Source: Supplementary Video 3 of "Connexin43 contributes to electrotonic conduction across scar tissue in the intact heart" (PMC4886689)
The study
The authors make transmural scars in the ventricles of adult male mice and use optical mapping, microelectrodes and simulations to test whether cells in the scar are electrically connected to the surrounding heart muscle.

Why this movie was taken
A Langendorff-perfused heart, about 30 days after left ventricular cryoinjury (3 mm probe), is stained with the voltage-sensitive dye di-4-ANEPPS; blebbistatin stops contraction. Transmural incisions were cut to alter the route through the muscle. The movie covers one S1 paced beat (100 ms cycle). Genotype is not stated for this heart (probably C57BL6). Single greyscale panel; brightness presumably follows the voltage signal (brighter = more depolarised), but no key is given. The central black oval and two black lines at right are unlabelled; they probably mark the masked scar and the incisions. The camera recorded 1000 frames per second; the movie's frame interval is not stated, and there is no clock or scale bar. The pacing site is not marked.

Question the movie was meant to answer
Where and when does the signal change across the heart surface during a paced beat, including on the side of the scar away from the pacing site?

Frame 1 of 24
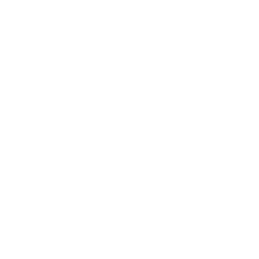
The ventricular muscle is mostly at rest, between beats, with its myocytes probably near their negative diastolic potential. These cells work as one electrical sheet: when one fires, sodium channels drive a rapid upstroke, and current passing through gap junctions brings its neighbours to threshold, so each paced beat travels as a wave. Di-4-ANEPPS in the membranes reports that voltage, and blebbistatin uncouples it from contraction, so signal changes should not be shortening.

About 30 days after cryoinjury, the killed myocytes will have been replaced by collagen, fibroblasts and perhaps some surviving myocytes. The central oval probably masks this scar, so its own voltage cannot be read here. The two dark lines running from its flank to the heart's edge could be incisions, but they could also be the two wires of the pacing electrode: in another recording that appears to show this same heart (Supplementary Video 4), a premature beat starts right beside one of them. The experiment asks when tissue beyond the scar activates: a wave could go around through intact muscle or, if scar cells are coupled, cross the scar.

For now no coherent front is present. A faint, grainy patch borders one end of the scar. Each point's brightness appears to be stretched to its own range, so this is probably muscle with a weak dye signal whose noise is magnified, as at the speckled heart margin, rather than a group of depolarised cells.

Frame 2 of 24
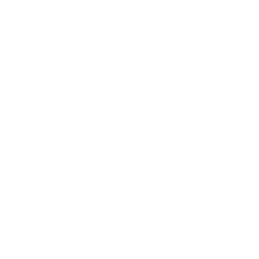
Most of the ventricular muscle is still between beats, but a first trace of depolarisation probably appears beside the scar. On both flanks of the first dark line's inner tip the signal rises together by about 4% of its range, while most of the rest of the muscle stays level or drifts down. The change is small, yet neighbouring points share it, which random flicker elsewhere does not match. It could be the stimulus passively charging the nearest membranes, or the first few myocytes reaching threshold; one interval cannot separate these.

The slight downward drift elsewhere, seen also just beyond the second line, probably reflects the tail of repolarisation from the previous beat; with a 100 ms cycle, some mouse myocytes could still be finishing recovery when the next stimulus arrives.

The faint patch at the scar's end neither spreads nor clearly brightens. Firing myocytes would be expected to recruit their gap-junction-coupled neighbours and enlarge it, so it is not the start of this beat. Nothing yet shows whether the beat crosses the scar or goes around it.

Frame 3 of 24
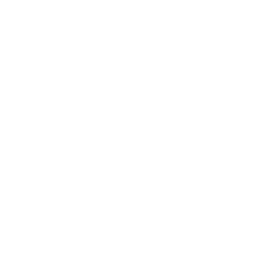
The paced beat is under way: the small group of myocytes beside the scar border is depolarising further, while the rest of the ventricle stays at rest. Signal rises around the scar-side tip of the first dark line, on both its flanks, building on the trace seen one frame earlier. The rise is graded and spans neighbouring points, as expected of a real local depolarisation.

No front led into this spot, so the excitation probably starts here, as expected where a stimulus drives membranes to threshold and sodium channels open. Some of the signal may still be passive charging by the stimulus. A start centred on the line's tip supports the reading that this line is part of the pacing electrode; a wave emerging from deeper muscle or the scar remains possible.

The muscle beyond the second line and across the scar has not activated, and still drifts slightly downward, so transmission is untested. The older faint patch has not joined the focus, so it played no visible part in starting the beat.

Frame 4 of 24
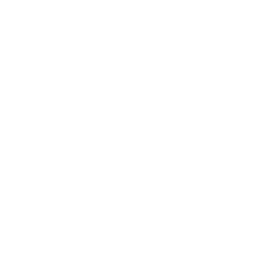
The paced beat has taken hold: the myocytes around the first line's tip are depolarising further and probably recruiting their neighbours. Signal there is brighter than before and now extends into muscle that was at baseline, falling off smoothly with distance. Growth favours a regenerative response, in which sodium current from fired cells passes through gap junctions and charges the resting cells ahead, over purely passive charging by the stimulus. The gradient probably mixes cells at different stages of their upstroke with light scattered from deeper layers.

Both flanks and the tip brighten together, with no clear delay across the line, which strengthens the reading of it as a pacing electrode rather than a cut. Spread is wider on the flank away from the second line; on the other flank it stays within the narrow strip between the lines. Muscle beyond the second line and across the scar remains at baseline, so neither block nor scar crossing has yet been shown.

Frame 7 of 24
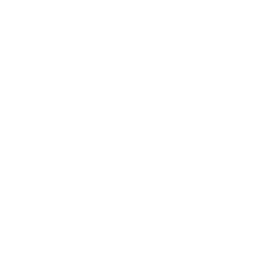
The excitation is now a spreading wave: myocytes near the electrode have depolarised further, and current through gap junctions is probably bringing the muscle beyond them to threshold. The signal strengthens in the strip between the two lines, then rises on the far side of the second line, faintly at first and clearly by now. It appears directly opposite the active strip, about one frame later and without a detour around the line's outer end. The earliest spot lies along the line itself, and the scar's edge beside it is not earlier. The second line is therefore unlikely to be a complete cut; the pair could be two pole wires lying over conducting muscle.

The start is slow: muscle around the electrode has brightened gradually over several frames. A small source driving a larger mass of resting cells can start slowly, and optical upstrokes are also slurred where cells in one recording volume fire at different times (PMC6798176).

The wave has advanced farther along the scar border than toward the heart margin. Faster conduction along myofibres could explain this, but so could an unmarked incision. The faint older patch dips together with resting muscle elsewhere, so the dip says nothing special about that patch. Muscle across the scar remains at baseline, so scar crossing is still untested.

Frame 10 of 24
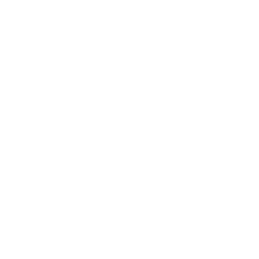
The beat is now a broad, regenerative wave: myocytes near the start have reached a high, nearly uniform signal, while cells ahead are probably being charged to threshold through gap junctions. The wave now advances in both directions along the scar border at similar rates, about an eighth of the scar's length per frame, so the side beyond the second line has largely caught up. Toward the heart margin it moves at only about two-thirds of that rate. This fits faster conduction along myofibres, though their orientation is not shown; in other mouse left ventricles paced at the same 100 ms cycle, conduction ran at about 33 cm/s along fibres and 18 cm/s across them (PMC3106008).

Muscle on the near side of the old faint patch brightens as the wave approaches. This is probably new depolarisation, though a weak signal and light scattered from the bright neighbouring muscle could add to it.

Across the scar, a weak, grainy signal persists without a front. It was already there at about this level before the beat began, so it is better read as noise in weakly signalling muscle than as early activation. No sign of scar crossing is therefore visible yet.

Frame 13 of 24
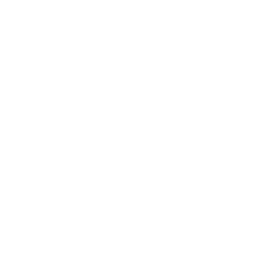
The wave now sweeps around both ends of the scar, as depolarised myocytes probably keep charging resting neighbours through gap junctions. The heart margin, which lagged, is mostly catching up. On the side beyond the second line, the front hugs the scar border and begins to turn its end. On the other side, the leading edge turns farther from the scar, leaving dim muscle near the border; slower border-zone conduction, fibre direction or an unmarked cut could explain this.

Behind both fronts the signal has slipped slightly below the bright crest, probably early repolarisation, which in mouse ventricle starts quickly through transient outward potassium current.

Across the scar no front has emerged, though the wave has travelled about a scar's width or more through muscle in each direction. Any crossing is therefore probably slower than this conduction, or too weak to excite the far muscle. The diffuse signal there has not grown, so noise or uneven dye signal now fits better than early activation.

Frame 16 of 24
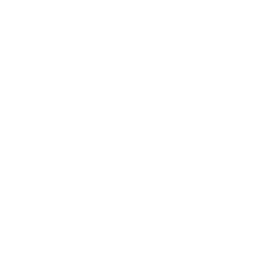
The depolarising wave is closing around the scar from both ends, and the heart margin near the start has now caught up. At the end reached from beyond the second line, the front still hugs the border. At the other end, the muscle next to the scar fires only now, about four to five frames after its close neighbours on the starting side. It is reached mainly from the outside: the wave passes the outer end of this narrow barrier, turns, and runs back toward the scar at an ordinary speed. That detour fits a local line of block, such as an unmarked incision or damaged muscle, better than generally slow border-zone myocytes. The gradual, intermediate signal along the line could be light blurred from its two sides or a few poorly coupled cells.

A faint rise also lines the far scar border, strongest near its two ends and weakest midway. It runs ahead of the bright fronts and climbs almost together along long stretches of border, so it could be weak current emerging from the scar, wave current hugging the border, or scattered light. The earlier case against crossing is therefore less secure, though no separate bright focus has appeared and most distant muscle remains at baseline.

The first-activated muscle has dimmed further below the crest, supporting early repolarisation.

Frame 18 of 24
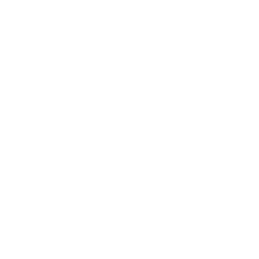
Muscle on the far side of the scar is now activating, and it starts at the scar border rather than only behind the two encircling fronts. Two groups of myocytes there, one toward each end of the scar, rise from a faint border signal to strong depolarisation and bulge outward, so they are probably firing and exciting neighbours through gap junctions. The border in each bulge leads the muscle just outside it by about one frame or more. Dimmer muscle still separates much of each bulge from the nearby main front, which makes scattered light a poor explanation for the earlier border rise.

This pattern fits current emerging from coupled cells in the scar. A bright strip along the border does join each bulge to its front, but this strip lights up almost at once: activation seems to sweep along it several times faster than through the rest of the muscle, which ordinary conduction around the rim would not do. Recruitment from within the scar, or a wave surfacing from deeper muscle, explains that better, though a fast surviving strand along the rim remains possible. The middle of the border is still dim, which argues against a uniform straight crossing.

The delayed muscle at one scar end is now fully depolarised, which completes the detour around the barrier there. The outlying distant muscle mostly remains unexcited.

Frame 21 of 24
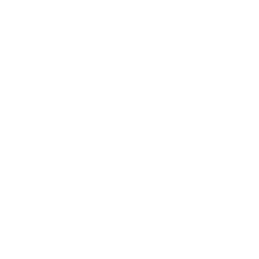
The far-side muscle has nearly finished activating. The two border bulges first merge with the encircling fronts and spread outward and toward each other. The muscle between them, midway along the border, then rises as a broad band that fires at about the same time from the scar edge outward. The combined wave moves on toward the far heart margin, where only a small group of myocytes, about 3% of the visible muscle, remains unexcited. The fronts probably collide here and stop, because the tissue behind each is refractory while its sodium channels recover from inactivation.

In this middle stretch the border has no lead over the muscle outside it, unlike in the two bulges. It was therefore probably excited from its two sides, where the waves meet, and gives no sign of a strong exit from the scar at this point. A general border-first order would not prove scar crossing in any case, because a wave bending around a dead obstacle could also reach its far border before the more distant margin. The earlier bulges remain the stronger hint of current leaving the scar.

Dimming now follows the activation order, spreading from the starting side around both scar ends, which supports early repolarisation trailing the upstroke.

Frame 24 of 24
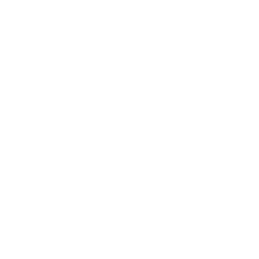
The last resting myocytes at the far heart margin have now fired, so the paced beat has activated all the visible muscle. The remaining dim pocket shrank steadily from its scar side and from one end, closing against the margin, as expected when gap-junction current from fired neighbours brings cells to threshold. No new front follows, so this beat ends without visible re-entry, probably because the surrounding cells are still refractory.

Dimming spreads through the muscle around both scar ends and reaches the far border while the margin is brightest. Muscle near the electrode, in contrast, has barely changed and stays well above baseline. This fits mouse repolarisation, with a fast early fall followed by a slower phase, and the sequence ends before recovery is complete.

The far border thus activated before its margin, but with the scar masked this shows arrival order, not route. Current through coupled scar cells remains plausible, while rim conduction or a deeper wave is not excluded.

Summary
Ventricular myocytes form one electrical sheet: sodium current drives each upstroke, and gap-junction current brings neighbours to threshold. Times are frame numbers because the movie's interval is not stated; if each frame is one camera exposure, the sequence spans about 24 ms. If the masked scar is about as long as the 3 mm probe, the wave's speed at that rate would be near 37 cm/s, close to values in other mouse ventricles (PMC3106008), so this rate is plausible. A trace of depolarisation appears at the scar border around the first line's tip at frame 2 and grows slowly through frames 3–4. The two lines are probably pacing wires. By frame 7 the wave has reached muscle beyond the second line, and by frame 10 it runs both ways along the scar. Fronts round both scar ends in frames 13–16; at one end the wave detours around a local barrier. The far border rises faintly at frame 16, and two strong bulges stand there at frame 18. The middle of the border fills by frame 21 and the far margin by frame 24, without visible re-entry. Dimming follows the activation order, probably as early repolarisation, but recovery is incomplete.

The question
The movie partly answers the question. The order of activation is clear: the near border first (frames 2–4), then muscle along the near side (7–10), muscle around both scar ends (13–16), the far border in two places (16–18), its middle (by 21) and the far margin (by 24). In the two bulges the border fires about a frame or more before muscle just outside it, and long stretches of border fire almost together, several times faster than the wave runs through most of the muscle. This favours current emerging from coupled scar cells, which is also the authors' reading of this beat. In a premature beat in what appears to be the same heart (Supplementary Video 4), the pathway around one scar end is blocked, yet a bulge at a similar place on the far border still fires, before the middle of the border and the muscle at that end. The encircling front from that end is therefore not needed. The scar is masked, so a fast surviving strand along the rim or a deeper wave remains possible.

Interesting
The far border fires in two separate places while its middle stays dim (frame 18). Conducting strands in the scar might exit there. The middle then fires with no border lead, so it was probably excited from the sides. I am confident of the pattern and less sure of the cause. Unmasked mapping of the scar, a cut along the rim and histology of surviving myocytes would separate these.

Muscle beside one scar end fires four to five frames after its close neighbours (frames 13–16), reached by a wave that turns around the outer end of a narrow barrier. The detour is clear; whether the barrier is an unmarked incision or damaged muscle is not. Photographs of the cuts, histology and pacing from the other side would test this.

Once established, the wave runs about one and a half times faster along the scar border than toward the margin (frames 7–10). This is clear and probably reflects fibre orientation, though an incision could also shape it. Diffusion tensor imaging of the same heart, and mapping before and after cutting, would distinguish them.

